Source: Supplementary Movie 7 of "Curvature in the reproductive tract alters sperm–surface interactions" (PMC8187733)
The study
The authues use microfluidics to make soft, curved liquid-liquid interfaces with radii of curvature in the range found among the folds of the fallopian tube, and film how bull sperm swim at them. Most experiments use single sperm enclosed in droplets; this movie uses microchannels.

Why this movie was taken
To compare sperm from the same population at interfaces of different curvature, in microchannels of different widths. Commercial thawed bull semen; bright-field imaging, no fluorescent marker, contrast-adjusted. Three panels side by side, from narrowest channel (left) to widest (right). The paper describes a channel 110 µm wide (radius of curvature 55 µm) and one 390 µm wide (radius 195 µm), which appear to be the left and right panels; the middle width is not given in the text. The curved edge in each panel is the liquid-liquid interface. The printed headings (Attacking, Transition, Progressive Mode) are the authors' own category names. Real time, clock 0.00 to 14.95 s, about 0.05 s per frame. Scale bars 100 µm.

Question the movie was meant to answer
How do sperm move and orient when they meet a curved interface, and does this differ between the three channel widths?

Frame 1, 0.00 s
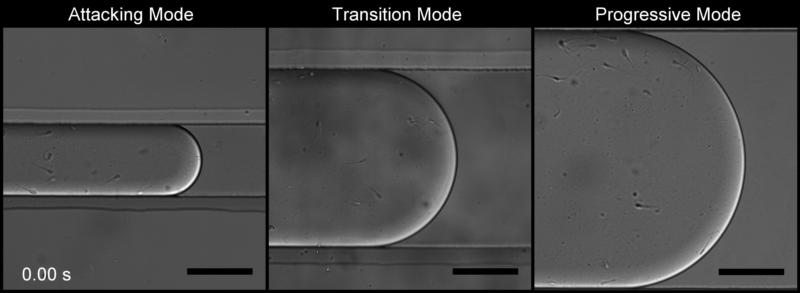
Bull sperm swim in a fluid that ends at a soft, curved liquid-liquid interface, standing in for the curved surfaces among the folds of the fallopian tube. Each cell has a flattened head about 10 µm long and a flagellum of roughly 50 µm, in which dynein motors slide microtubules against each other, using ATP, to send bending waves toward the tip. At this scale viscosity dominates, so a sperm moves only while it beats. In other work, sperm gather at walls and follow them, because contact and the flow they generate keep the head turned toward the surface.

The experiment asks whether curvature changes that behaviour. In the narrowest channel the radius (about 55 µm) is close to one sperm length; in the widest (about 195 µm) it is several lengths, so the surface bends little beneath each cell.

At the start, sperm are scattered through all three channels with mixed orientations. Several lie well behind the narrow cap, the middle channel holds a few in its interior, and the widest has a group near one side wall where the curve begins, plus a few cells close to the interface. Thin curved tails identify some as sperm, but one frame cannot show which are motile; thawed semen usually includes immotile cells.

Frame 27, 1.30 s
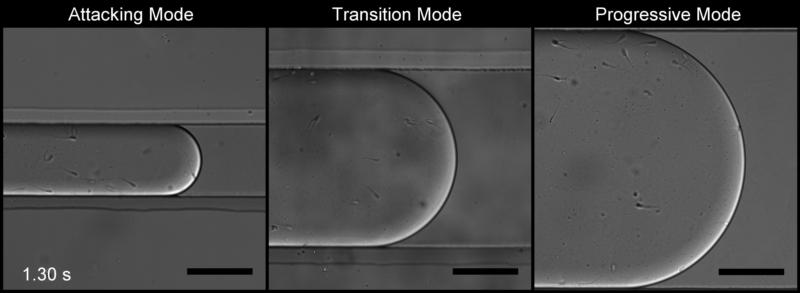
Sperm are already following the interface in both directions in the widest channel, so this gentle curve guides motile cells rather than stopping them. From the crowded side wall, one runs about 55 µm along the curve toward the apex at roughly 45 µm/s, with another some 40 µm behind. On the far flank, a sperm slides about 40 µm the other way, from the curve toward its own side wall. Contact or hydrodynamic attraction probably keeps them turned along the surface. Two more cells creep along it at only about 15 µm/s, while several interior cells stay put, probably immotile after thawing.

The narrow cap does not hold its first visitor: a sperm-like feature slides about 30 µm along it from the apex at roughly 25 µm/s, though its head is unresolved.

In the middle channel, one sperm advances about 20 µm toward the cap, its head rocking. A second beats and swings from facing the side wall to facing obliquely capward while its head moves only about 10 µm, so weak propulsion or partial attachment is likely. Another runs capward along that wall.

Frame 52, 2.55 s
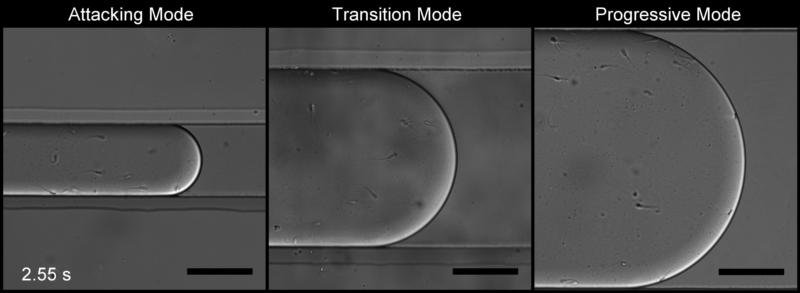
Surface-following persists on the gentle curve at nearly free-swimming speed. In the widest channel, the leading sperm covers another 65 µm or so along the interface at about 50 µm/s, and the one behind it enters the curve and gains about 50 µm at 40 µm/s. The far-flank sperm keeps sliding toward its side wall at about 25 µm/s, so the surface sets a path but not a direction of travel.

In the narrow channel, the sperm-like feature on the cap slides a further 30 µm or so away from the apex at the same steady speed. Along the adjoining side wall, sperm run in both directions at about 45 µm/s, while two interior cells swim capward at about 30–35 µm/s.

In the middle channel, the swinging sperm turns back to face the side wall as its head gains about 15 µm; this reversal argues against steady circling and fits a weak, uneven beat. Its head-rocking neighbour gains about 25 µm at 20 µm/s. A fainter, out-of-focus cell swims capward about 30 µm inside the opposite wall at 33 µm/s, and the wall-runner covers about 55 µm.

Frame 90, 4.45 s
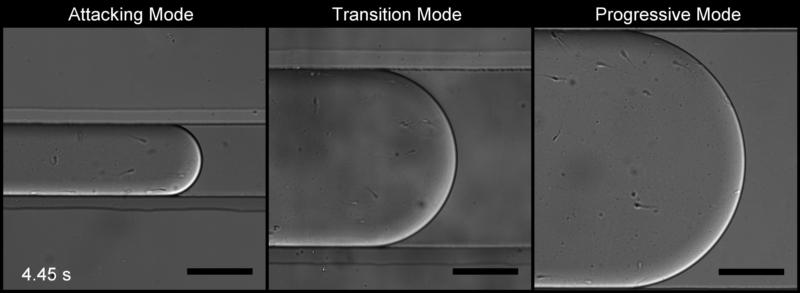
The middle interface now steers its first arrival: the sperm running along the side wall stays on the boundary where the wall gives way to the curve, at about 3.3 s, and turns with it, covering about 70 µm at roughly 35 µm/s. It meets the interface almost tangentially, so thrust has little inward component to stall it. The head-rocking sperm, aimed at the cap, gains about 30 µm and is still well short. The fainter cell advances about 70 µm at 37 µm/s, swimming rather than drifting, since neighbours stay put. The swinging sperm tilts and straightens with little headway.

In the widest channel, two sperm travel about 85–90 µm along the interface at roughly 45–50 µm/s, and the leader passes a slow cell creeping the other way.

In the narrow channel, the sperm that slid along the cap leaves it for the side wall without stopping. Another runs capward along that wall at about 50 µm/s. Two interior sperm swim nearly parallel to the walls, gaining about 65 and 50 µm. No head-on stall is visible yet.

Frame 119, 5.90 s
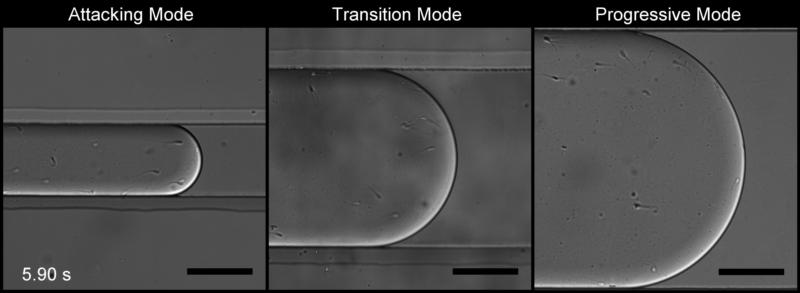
Even the tight narrow cap can be followed: a sperm reaches it at about 4.5 s and slides over the apex, covering some 40–50 µm at roughly 35 µm/s with its tail reaching obliquely inward. A faster sperm from the same wall, at about 60 µm/s, enters the curve behind it. Two interior sperm still approach: one gains about 55 µm and lies just inside the start of the curve, the other about 40 µm. The sperm that left the cap earlier runs on outward along its wall.

In the middle channel, the wall-runner keeps to the curve at about 30 µm/s. The rocking sperm gains about 30 µm, its head brightening and dimming, probably as the flattened head rolls, and remains some 40 µm short. The fainter cell advances at about 36 µm/s. The swinging sperm creeps nearly 20 µm toward its side wall, so weak, uneven propulsion is likelier than firm attachment.

In the widest channel, two sperm follow the interface toward the apex at about 40–50 µm/s, and the far-flank sperm leaves the curve along its side wall.

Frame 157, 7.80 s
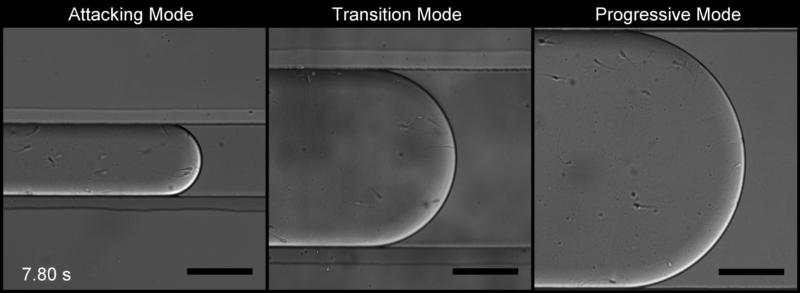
Head-on pressing and surface-following now occur together at one curvature. At the narrow cap, two sperm come to lie side by side, heads against the boundary and tails inward, from about 7.3 s; their advance stops while they keep beating. Another arrives nearly perpendicular, yet its head shifts about 55 µm along the curve through the apex. Meanwhile the earlier slider runs out along the opposite wall, and the faster sperm behind it rounds the same cap at about 50 µm/s.

In the middle channel, the rocking sperm swims almost straight at the interface at about 20 µm/s, then stalls within a few micrometres of it, tail nearly perpendicular, presumably because the interface blocks its head. The fainter cell bends away from its side wall, meets the curve obliquely and starts along it. The wall-runner keeps following, and the swinging sperm reaches its side wall.

In the widest channel, one sperm crosses the apex at about 47 µm/s and another follows. A slow creeper halts near the apex with its tail oblique to the surface, so gentle curvature does not rule out stalling.

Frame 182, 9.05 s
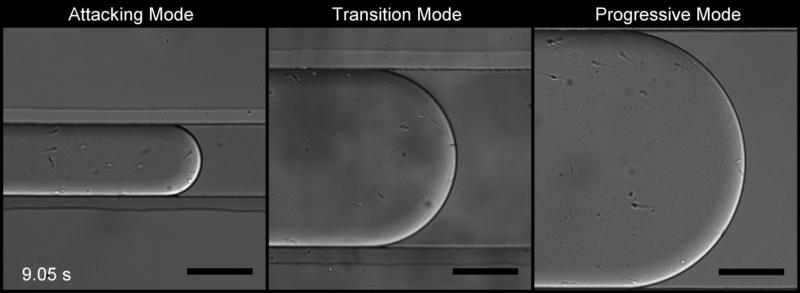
The way a sperm meets the surface seems to decide whether it slides or stalls. In the middle channel, the fainter cell, having arrived obliquely, moves about 40 µm along the curve toward the apex at roughly 35 µm/s, its free-swimming speed; the surface probably blocks inward motion while thrust drives it tangentially. The sperm that came from the side wall moves about 45 µm along the curve from the other side. The head-on sperm stays pinned within a couple of micrometres, tail nearly perpendicular, until the wall-derived cell passes it at about 9.0 s.

At the narrow cap, the side-by-side pair stays head-on until about 8.2 s, roughly a second. One sperm then swings its head and creeps along the curve, a second stays close to the same spot, and another creeps the opposite way; their identities cannot be linked through the crowd. The two sperm that rounded this cap continue outward along the wall.

In the widest channel, the second sperm crosses the apex at about 40 µm/s, passing the stalled cell, which barely moves.

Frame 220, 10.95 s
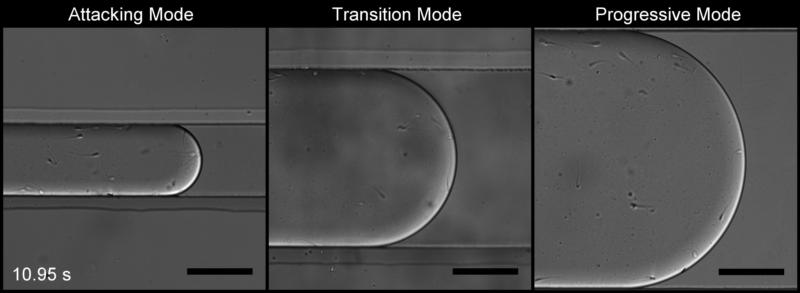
Two middle-channel sperm now pass each other on the interface near the apex, at about 9.8 s, and keep going at roughly 40 µm/s, each covering about 70 µm. The surface therefore guides cells both ways without trapping either. The head-on sperm stays near its contact site and creeps only about 12 µm. The swinging sperm, having met its side wall, has turned and now follows it away from the cap.

In the narrow channel, the two sperm that rounded the cap run outward along the side wall at about 45–50 µm/s, so rounding the cap need not end in capture. Cells from the head-on crowd move differently, sliding along the tight curve at only about 15 µm/s; one, its head resolved, keeps its tail trailing obliquely. Behind them an interior sperm gains about 65 µm, while another first swings toward the wall, then gains some 35 µm.

In the widest channel, the sperm that crossed the apex follows the curve onward for about 75 µm at 40 µm/s, body nearly tangential. The stalled cell starts to creep again.

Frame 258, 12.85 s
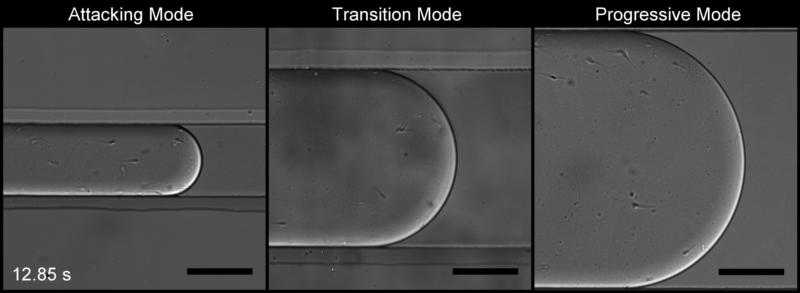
Gentle curvature lets a sperm keep swimming at full speed while it turns with the surface. In the widest channel, the cell that came over the apex covers another 75–80 µm at about 40 µm/s. Its path bends less than the arc does, so its head drifts to some 15–20 µm inside the visible edge, farthest as it passes a cell creeping the opposite way at about 10 µm/s. Hydrodynamic guidance, a sidestep around that cell, or contact with a sloping interface out of focus could explain the gap; bull sperm within 15 µm of a wall have been counted as wall swimmers elsewhere [PMC4876399]. Another slow cell shifts about 20–25 µm near the apex.

In the middle channel, two sperm slide apart along the curve at about 36–40 µm/s, while the formerly head-on cell creeps at about 10 µm/s.

At the narrow cap, one slow sperm reaches the edge of the curve and turns its head off the boundary; another creeps toward it. A third leaves the curve for the opposite wall. Two interior sperm gain about 45–60 µm capward.

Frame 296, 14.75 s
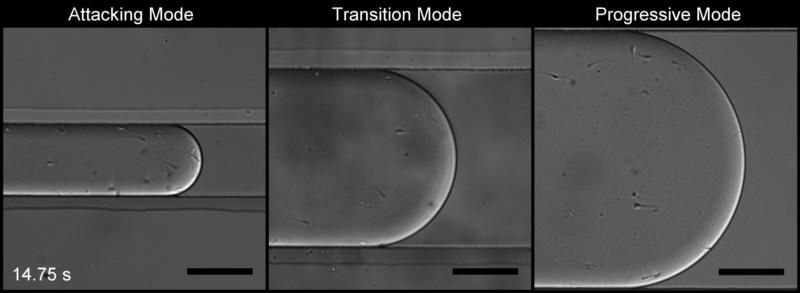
Tight curvature does not hold every sperm: two leave the narrow cap while others arrive. From the slow cells gathered at the edge of the curve, one runs about 95 µm outward along the side wall at roughly 55 µm/s, faster than the cap's slow movers. A second turns off the boundary and cuts across the channel interior at about 32 µm/s. Two sperm coming from the same wall follow the curve inward to the apex at about 35 µm/s, and others creep in from the opposite flank. By the last half second several small dark heads lie at the apex, their tails spread inward at different angles, consistent with pressing against the boundary.

In the middle channel, the wall-derived sperm completes its passage from one side of the curve nearly to the other wall, still at about 37 µm/s. The fainter cell slides on the other way, and the formerly pinned one picks up to about 17 µm/s. An interior sperm gains about 40 µm capward.

In the widest channel, the tracked sperm runs another 65–70 µm at about 36 µm/s, its path turning with the arc and drawing closer to the edge.

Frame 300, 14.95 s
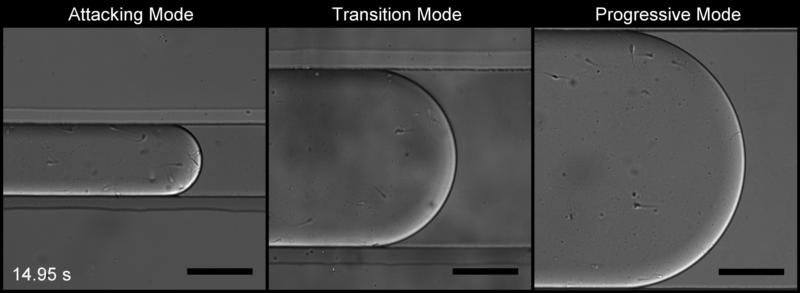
Several sperm at the narrow apex keep beating in the last 0.2 s without leaving it, as expected if the interface blocks their heads while their flagella go on generating thrust. Dark heads and tail-like lines crowd together there, their angles changing from frame to frame. Head-on pushing by some of them is likely, but the interval is too short, and the crowd too dense, to separate pressing from slow sliding.

Just behind them, an interior sperm rotates from oblique to nearly parallel with the channel while gaining about 6 µm (roughly 30 µm/s). Its neighbour near the side wall bends its flagellum and tilts its head, advancing only a few micrometres. Both changes are probably within-beat steering.

The sliding sperm in the middle and widest channels show no new response in so short a time. The movie therefore ends with sustained surface-following traced at all three curvatures, and with stalled or creeping cells at all three as well. The clearest difference is that crowding and paired head-on contact appear at the narrow cap, so curvature seems to bias behaviour rather than dictate it.

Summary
Bull sperm swim by sending dynein-driven bends along the flagellum, and at this scale they advance only while beating. When a soft interface blocks the head, continuing thrust can press the cell against it or drive it along the tangent. From the start, sperm in the widest channel follow the interface in both directions. One is tracked from the crowded side wall over the apex and down the far flank, about 600 µm in 15 s at roughly 40 µm/s; another crosses the apex at about 45–50 µm/s. In the middle channel, a sperm from the side wall joins the curve at about 3.3 s and follows nearly all of it by 14.75 s at about 35 µm/s. A second meets the curve obliquely at about 7 s and slides the other way. A third arrives head-on, stalls for about 2 s and then creeps. In the narrow channel, at least two sperm round the cap without stopping (4.5–8.7 s) and leave along the opposite wall. Others press head-on side by side for about a second (7.3–8.2 s), then creep along it at about 15 µm/s. Later some leave the cap, and several crowd its apex at the end.

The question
The movie answers this partly. Sperm meeting the interface nearly tangentially tend to slide along it at close to free-swimming speed, and those meeting it nearly perpendicular tend to stall or creep with the tail held inward. Both outcomes occur in the middle and narrow channels, and the widest also holds slow cells, one stalled near the apex at about 7–9 s. What differs is the mix: long, fast slides dominate in the widest channel, the middle shows both clearly, and crowding with paired head-on contact is seen only at the narrow cap. This trend agrees with the printed headings, which could also bias the reading. But the narrow cap does not prevent surface-following. Cells were few, and arrival angle, crowding and intrinsic speed varied along with curvature, so the movie cannot isolate curvature as the cause.

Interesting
First, arrival angle may select the response within one curvature: in the middle channel a tangential and an oblique arrival slid while a head-on one stalled (3.3–9.05 s). Confidence is moderate for that contrast but low as a rule, because at the narrow cap one near-perpendicular arrival kept shifting along the curve (5.90–7.80 s). Plotting contact angle against outcome for many sperm at each radius would test it.

Second, head-on contact appears reversible. The pinned middle sperm began to creep after about 2 s, and cells from the narrow cap's crowd left along the wall or through the interior (10.95–14.75 s). In an oviduct this could let sperm escape tight pockets. The departures are clear; which cell had pressed head-on is not. High-magnification tracking could measure dwell times and show whether asymmetric beating precedes escape.

Third, the widest-channel sperm drifted to some 15–20 µm inside the visible edge as it passed an oncoming cell, then drew closer again without much loss of speed (11–14.5 s). This could be a sidestep, hydrodynamic guidance at a distance, or contact with an interface sloping out of focus. The gap is fairly certain, its cause is not. Three-dimensional imaging of the head and a labelled interface, with flow tracers, would separate these.

